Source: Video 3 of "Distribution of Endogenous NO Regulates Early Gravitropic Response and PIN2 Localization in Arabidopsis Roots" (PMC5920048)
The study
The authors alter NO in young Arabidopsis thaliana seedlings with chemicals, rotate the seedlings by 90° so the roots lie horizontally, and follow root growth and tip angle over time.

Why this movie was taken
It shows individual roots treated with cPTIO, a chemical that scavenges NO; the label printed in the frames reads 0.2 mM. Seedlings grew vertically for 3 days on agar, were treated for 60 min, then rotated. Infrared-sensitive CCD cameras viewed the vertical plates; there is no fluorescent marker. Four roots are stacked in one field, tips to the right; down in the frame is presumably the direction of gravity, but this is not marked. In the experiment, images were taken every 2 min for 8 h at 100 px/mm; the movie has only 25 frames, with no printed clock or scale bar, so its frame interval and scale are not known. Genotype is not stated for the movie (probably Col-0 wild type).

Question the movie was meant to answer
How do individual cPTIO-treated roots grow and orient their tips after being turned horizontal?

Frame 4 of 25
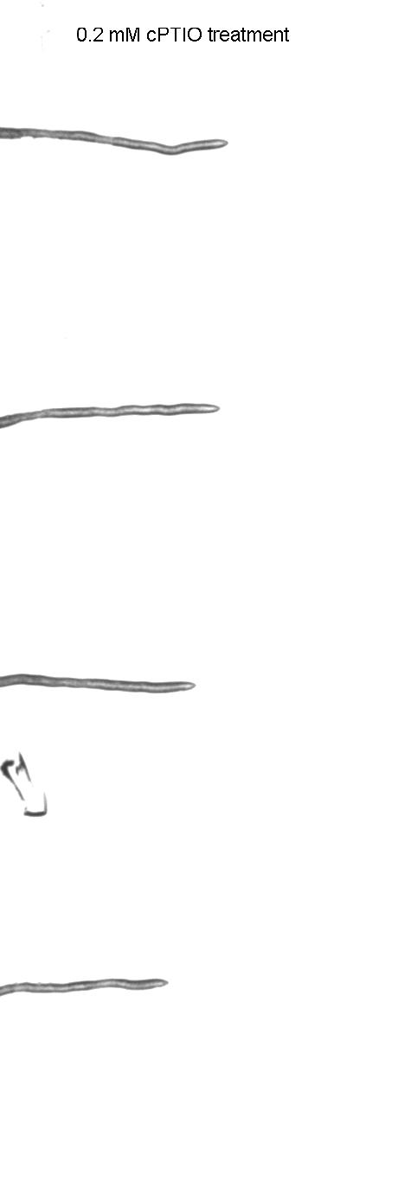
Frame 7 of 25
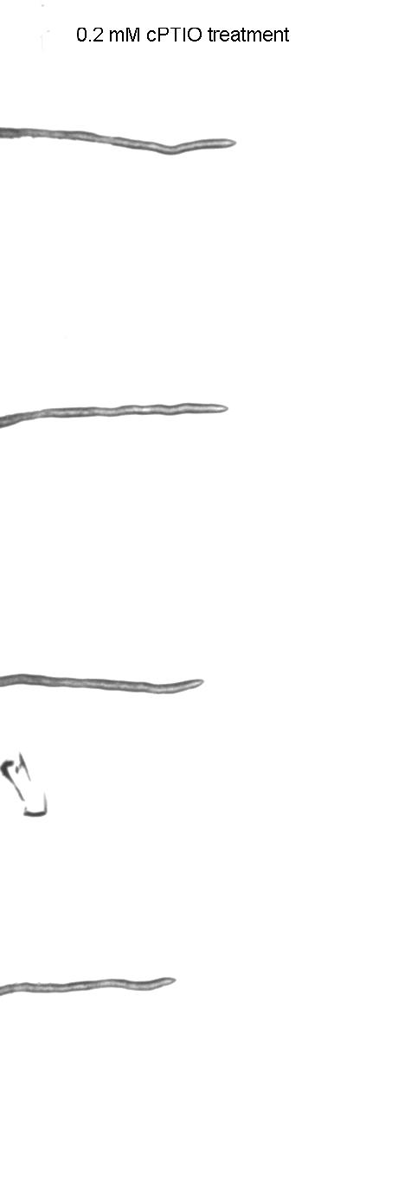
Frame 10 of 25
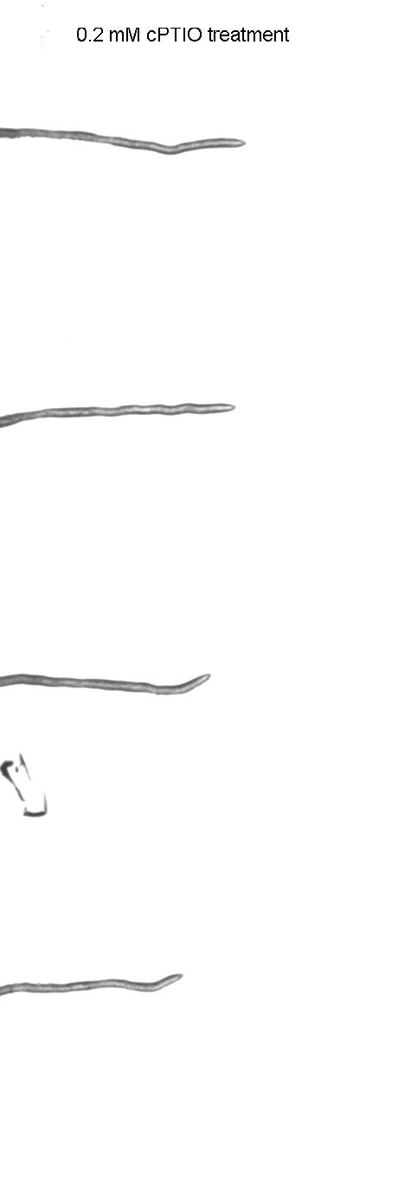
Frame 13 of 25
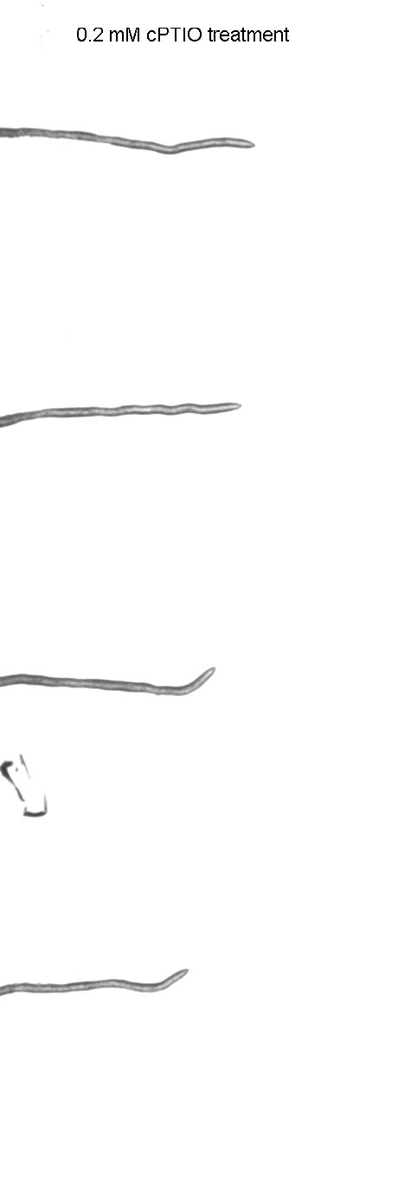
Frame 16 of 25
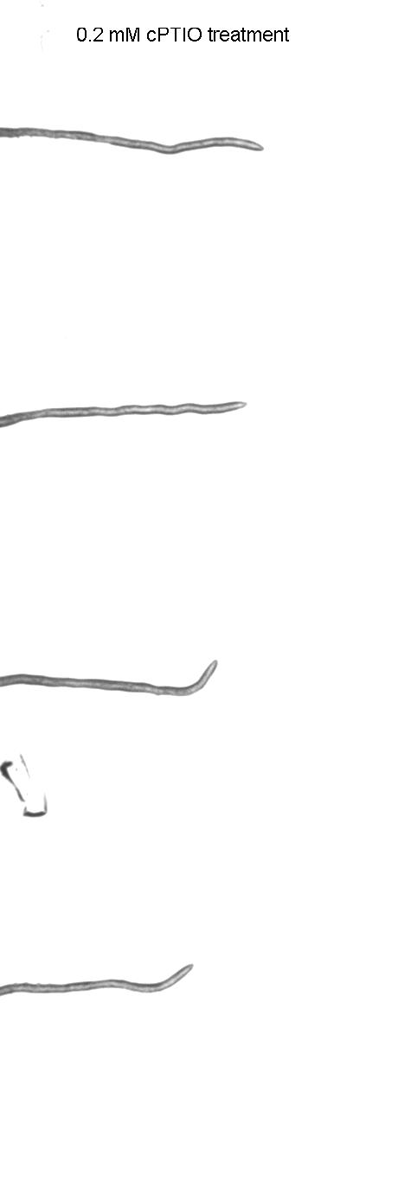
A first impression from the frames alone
Upward bending has the timing and, in the third root, nearly the size of a gravity response, but the opposite sign. Seen in frames: both apices start to rise between frames 4 and 7. They turn in one direction only, without oscillating, and then level off, the third near 70° and the lowest near 40°. According to the earlier notes, untreated roots begin turning down over the same frames and end 70-90° down. Noise or nutation would more likely wander or reverse. Inference: these roots may not be gravity-blind; the sign of the flank response may be inverted. One route is the known biphasic auxin response: if cPTIO lowers auxin level or sensitivity enough, extra auxin on the lower flank could promote expansion instead of slowing it. Auxin sent to the wrong flank, or a tropism to a chemical or water gradient in the agar, would look the same. The notes favour a disrupted gravity signal and do not test true sign inversion. Only two roots here do this.

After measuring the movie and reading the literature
Some nitric-oxide-starved roots bend up, not down
After being laid on their side, two of four roots treated with a nitric oxide scavenger bend smoothly upward instead of down, in the usual bending zone but later and more slowly than untreated roots; the authors already report, count and plot such upward bending.

A root laid on its side normally slows growth on its lower flank and turns down. In this movie two of four roots treated with 0.2 mM cPTIO turn up instead. The third swings from -2 to +70 degrees and the lowest from +2 to +40, almost without reversal, then both level off. A third root rises slightly (+15) and the first turns down late. The same tracker finds all four controls turning down by 70-96 degrees, and other tip lengths and thresholds give the same end angles.

The likeness to a gravity response is good but incomplete. Early peak curvature lies about 30 px behind the tip, within the control range. Onset is frame 5-7 against 3-5, and the turn is slower in every setting (3.2-5.2 against 5.7-9.2 degrees per frame). Across the three treated movies, 4 of 11 growing roots bend up strongly, in two movies of three; none of four controls does.

The source paper reports this as a main result. Its abstract says lowering NO can reverse gravitropism; Fig 2 counts upward roots; Fig S2 plots them, and its 0.2 mM traces appear to include these roots.

Mechanism is untested in the movie. No opposite rotation, clinostat or auxin sensor was used, and none can be added here. The paper's own evidence is that up-bending roots at 1.0 mM carry more PIN2-GFP on the upper flank, with lower/upper falling to about 0.3. This favours a reversed flank signal, as in lazy mutants, and speaks against the reader's biphasic route, which needs extra auxin below. But it is thin. The class percentages fit 2, 1 and 4 of seven roots, so the inversion may rest on two (inference); roots were sorted by their bend; and in the pooled cPTIO roots PIN2 is merely symmetric.

Whether gravity sets the upward sign is open. Treated roots go up, level or down, and at 1.0 mM starting tilt seems to matter by eye. Yet at 0.2 mM several up-tilted roots turn down, and starting angle does not predict the outcome significantly (p 0.10-0.27, n = 11). cPTIO's signal is lost from cultured cells within about two hours, so the NO link is indirect too.

Two cautions: two 0.2 mM percentages are swapped between text and Fig 2B, and a non-growing Video2 root rests at +20 degrees, which a final-angle rule would call negative. The observation is confirmed, and it is the paper's own.

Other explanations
(1) Gravity guidance lost, sign set by chance or starting tilt, 0.4 (partly overlaps with reversed flank signal, because it concerns what sets the sign). For: up, level and down within one treatment; in Fig S2 at 1.0 mM, by eye, most roots starting clearly tilted up end up; pooled PIN2 symmetric. Against: at 0.2 mM several roots starting -15 to -45 deg (up) still turn down, and negative ones start near level; start-end rank correlation in 11 movie roots is not significant in any of four settings (rho 0.36-0.53, p 0.10-0.27).
(2) The reader's biphasic auxin route (extra auxin on the lower flank promotes growth), 0.1. For: nothing measured. Against: PIN2 lower/upper is inverted, not raised, in up-bending roots (few roots). Not excluded without an auxin sensor.
(3) Chemical or water gradient, or plate effect, 0.1. For: seedlings were moved to fresh agar and solution poured on; 3 of the 4 upward 0.2 mM traces in Fig S2 appear to come from this field (inferred by matching curves). Against: also in Video2; controls received solvent in the same way.
(4) Artefact or passive lifting, <0.03: local, progressive curvature with 57-65 px growth, stable to segmentation settings.

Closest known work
Nearest: PMC5920048 (source; opened): same roots, same phenomenon, with counts, traces and PIN2 inversion. Left as new: only the measured lag and slower rate of the two up-benders here, a small detail.
PMC7893674 (LAZY review; opened by passages): lzy/ngr/dro mutant roots bend up with reversed auxin and PINs; genetic, not cPTIO.
PMC10505559 (opened by passages): lateral roots moved below their set-point bend up with more auxin on the upper flank; normal lateral roots, no cPTIO.
PMC8197844 (opened by passages): 1 mM cPTIO reduces wild-type bending at 24 h; no upward bending in the passages read.
PMC3756283 (opened by passages): cPTIO signal in Arabidopsis cultured cells falls within minutes, near zero by 130 min; not gravitropism.
PMC10942638 (abstract only): NGR/LAZY proteins direct auxin flow in gravitropism.

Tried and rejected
Exact kinetic match with controls: rejected, rate lower in all settings; onset later or touching the control range. Abnormal bending zone: rejected. Starting angle as predictor: not significant. Growth slowing as a marker of up-benders (late/early 0.42-0.78 against 0.65-1.18 in down-benders, p = 0.056, n = 5 and 5, post hoc): not established. Repeated frames: none; compositing not testable. Late peak-curvature positions are unreliable (search limit 70 px, old bends). A first robustness run returned no output; a lighter version worked. Fig S2 could only be read by eye.

